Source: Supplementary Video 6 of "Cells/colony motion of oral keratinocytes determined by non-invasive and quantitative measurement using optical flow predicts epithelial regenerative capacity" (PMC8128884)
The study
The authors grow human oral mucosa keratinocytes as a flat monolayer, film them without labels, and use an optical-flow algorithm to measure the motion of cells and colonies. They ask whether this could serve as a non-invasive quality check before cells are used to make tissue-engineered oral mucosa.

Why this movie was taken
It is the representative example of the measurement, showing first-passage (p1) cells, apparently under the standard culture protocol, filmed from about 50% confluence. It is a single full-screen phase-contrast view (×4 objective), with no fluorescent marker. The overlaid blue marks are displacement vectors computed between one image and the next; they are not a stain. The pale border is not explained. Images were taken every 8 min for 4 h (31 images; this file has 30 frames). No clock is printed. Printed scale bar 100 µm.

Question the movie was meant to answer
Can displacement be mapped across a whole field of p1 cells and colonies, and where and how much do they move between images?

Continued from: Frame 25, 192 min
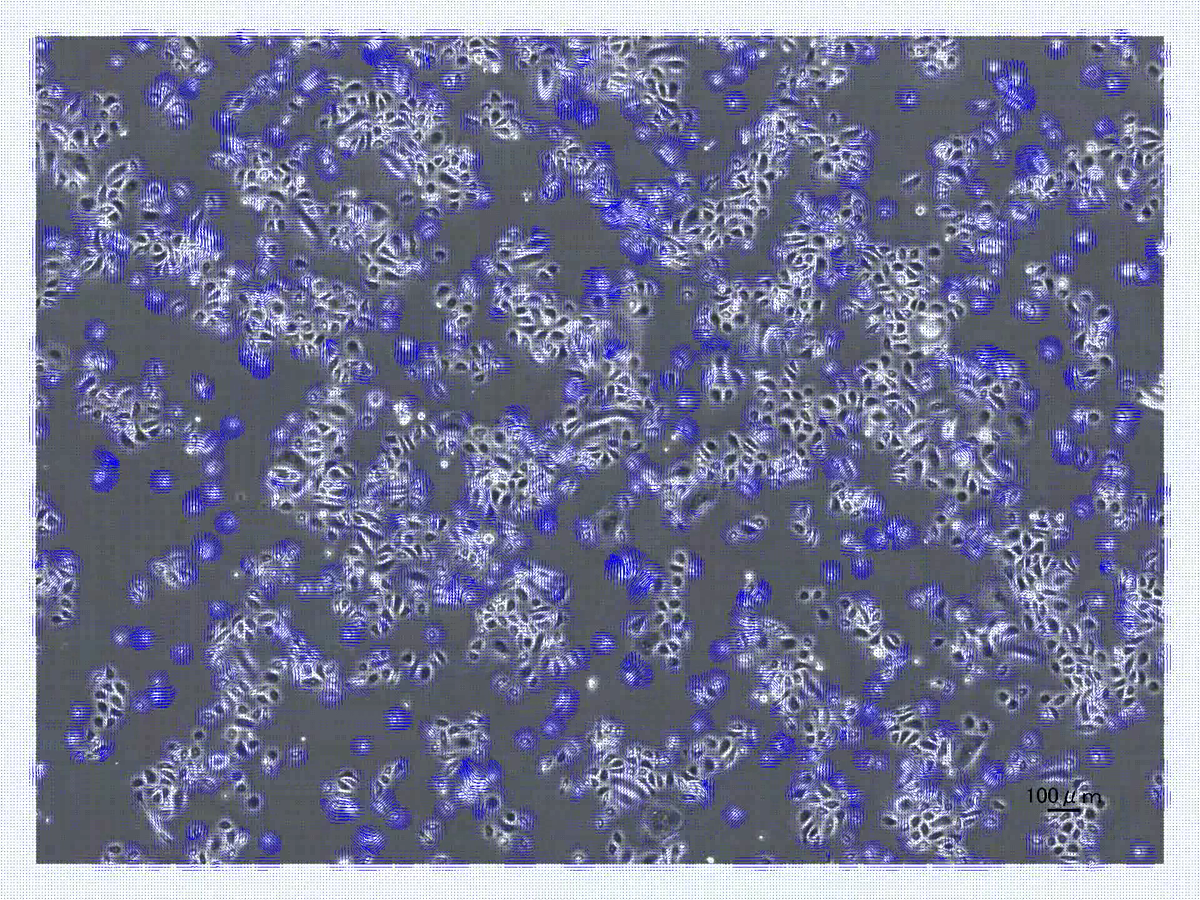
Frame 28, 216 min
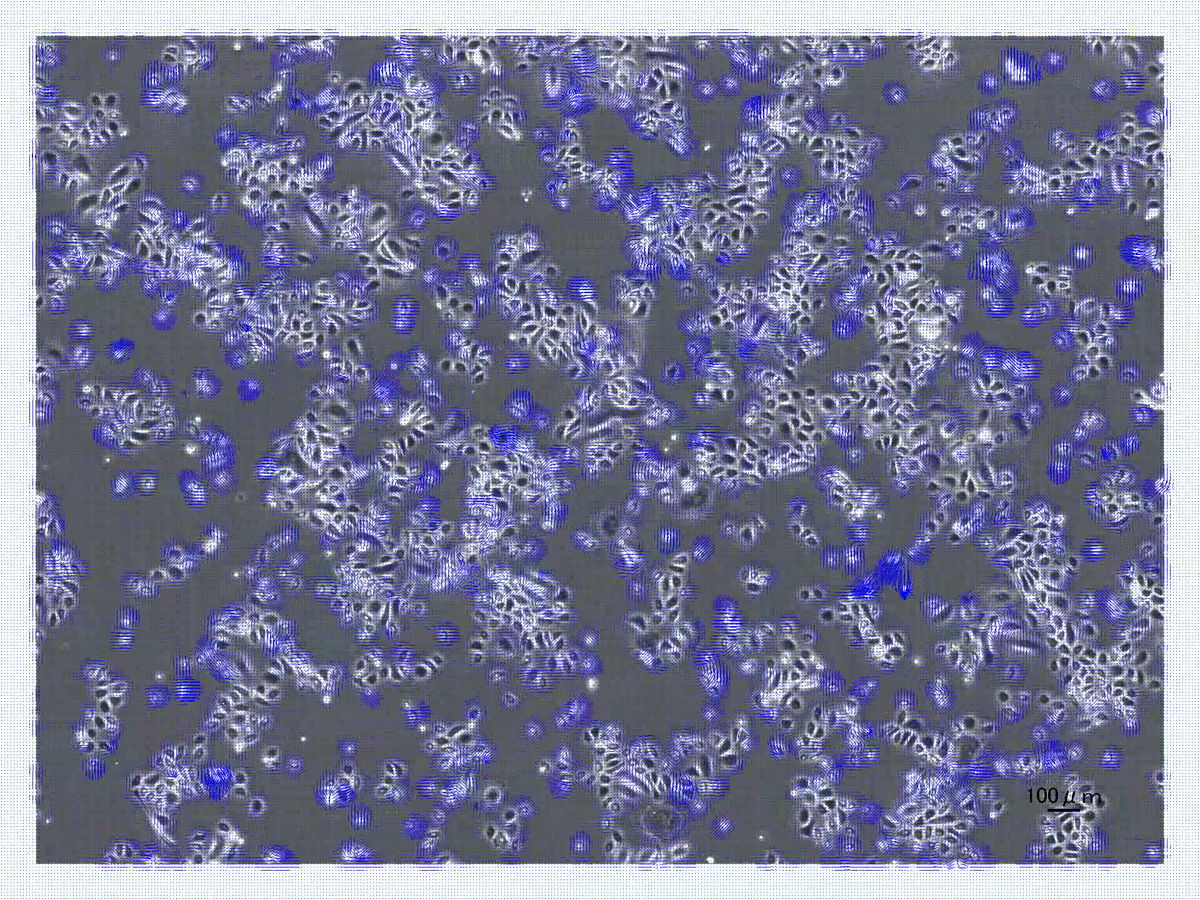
The keratinocytes are still recruiting neighbours at colony tips, and division keeps adding cells between them. In the lower-central field, the large fan-fronted cell beneath a short vertical chain closes the gap and appears to join by 208 min. The chain's lower end is then broader and more compact, as expected if crawling into contact is followed by adhesion and spreading. The chain otherwise stays put, so the newcomer did the travelling.

To its right, the rounded cell above the colony arm divides: still single at 200 min, it is two small bright cells at 208 min, and these have flattened among their neighbours by 216 min. The small cluster at this spot therefore comes partly from division, not only from cells gathering. The arm below keeps shortening toward its colony, and the contact between them has opened by 200 min. Below the arm, loose cells merge into a strip by 208 min and lengthen toward it by 216 min.

Farther right, dense vectors follow a large ragged-fronted cell advancing toward a small colony at about 4 µm/min. The long, splayed vectors at 216 min also span a smaller cell coming the opposite way, so they are probably part real travel and part mismatch.

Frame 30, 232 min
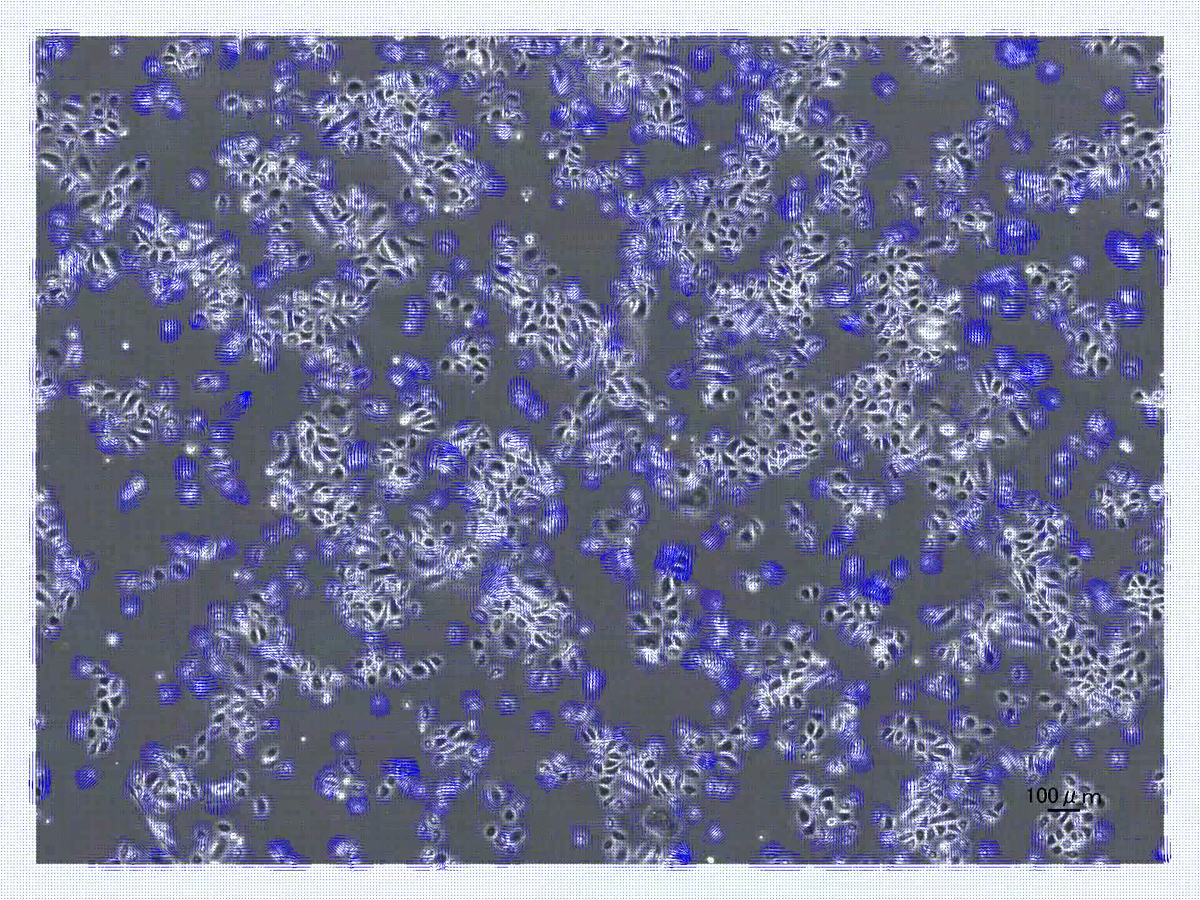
The keratinocytes end the recording still trading contacts and still dividing. In the lower-right field, the large ragged-fronted cell comes down to the upper edge of the small colony by 232 min, while a smaller cell passes it in the opposite direction, so the splayed vectors of 216 min combined two real paths. Above, another small group extends an arm toward the same colony, and the elongated colony at the right spreads across most of the gap to the right-central mass, probably by lamellipodial crawling. At the top of the vertical chain, a free cell has arrived by 232 min, and the crossing vectors there probably mix its approach with mismatch.

Contacts also fail. Beside the large bright cell in the right-central colony, an arched band breaks up, leaving one cell alone, probably because traction exceeded weak adhesion. In the left-central field, two more rounded cells have each become two by 224 min.

Over the whole recording, free cells and small groups travelled, large colonies broadly held position and jostled internally, and dozens of cells divided. Displacement can therefore be mapped across the field, but dense vectors alone cannot separate travel from the shape changes of spreading and mitosis.

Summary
First-passage oral keratinocytes behave as a loosely coupled, proliferating population: free cells and small groups crawl across bare substrate, while large colonies broadly hold position and jostle internally. Motion picks up over the first 24 min or so, then stays roughly steady. Free cells follow nearly straight paths, typically at 1–3 µm/min; a few large, fan-fronted cells reach about 4–5 µm/min, including one that joined a group by 48 min and another that joined a chain by 208 min. Cells left of the upper-central colony converged by 144 min, then spread into a nearly continuous chain by 192 min. Contacts also failed: a ring beneath the right-central colony broke up from 184 min, and cells were still joining and separating at 232 min. Throughout, flat cells round up, stay still for roughly 25–50 min and split into two; more than 40 such divisions can be followed, most clearly in the unmarked video of the same field (Supplementary Video 5). Lamellipodial protrusion, integrin grip, myosin contraction and cadherin adhesion probably drive the movement, but none is labelled.

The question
Largely yes. Displacement can be mapped across the whole field: every frame has vectors around free cells, along colony margins and inside colonies. Free cells move most, margins next and interiors least, and this order holds throughout, without a common direction. Fixed specks and opposite cell paths argue against stage drift. How much cells move is less clear from the overlay, because it has no magnitude scale; speeds here come from following cells against the scale bar. Very dense patches have several meanings: a cell arriving on a group (32 min), a large cell entering the field (120 min), a flat cell retracting into mitosis, or crossing paths with some mismatch (216 min). Rounded mitotic cells carry few vectors. The movie does not test cell quality, although the group reports that motion correlates with proliferative capacity (PMC10392064).

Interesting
First, dense vectors often cover a flat cell just before it rounds, then fade until its daughters spread. Displacement maps may therefore carry a mitotic signal as well as migration. I am confident of the pattern in about twenty divisions followed, not of its share of the total. Tracking a nuclear label alongside the flow field would measure it.

Second, contacts form and fail within tens of minutes, as the ring that broke up from 184 min shows. Junctions may be weak or immature: the group's later cultures used 0.06 mM calcium, and blocking EGFR or Src raised E-cadherin and favoured colonies (PMC10392064). I am confident of the rearrangements, not of the cause here. Imaging E-cadherin and desmosomal proteins while varying calcium would test it.

Third, the bright patch in the right-central colony is one large, thick cell with a granular centre and a flat skirt, roughly 100 µm across. It is spread at 0 min, domed by 64 min and still there at 232 min. Other very large cells stay flat. They could be differentiating, polyploid or senescent; involucrin, DNA content and p63 staining would tell.

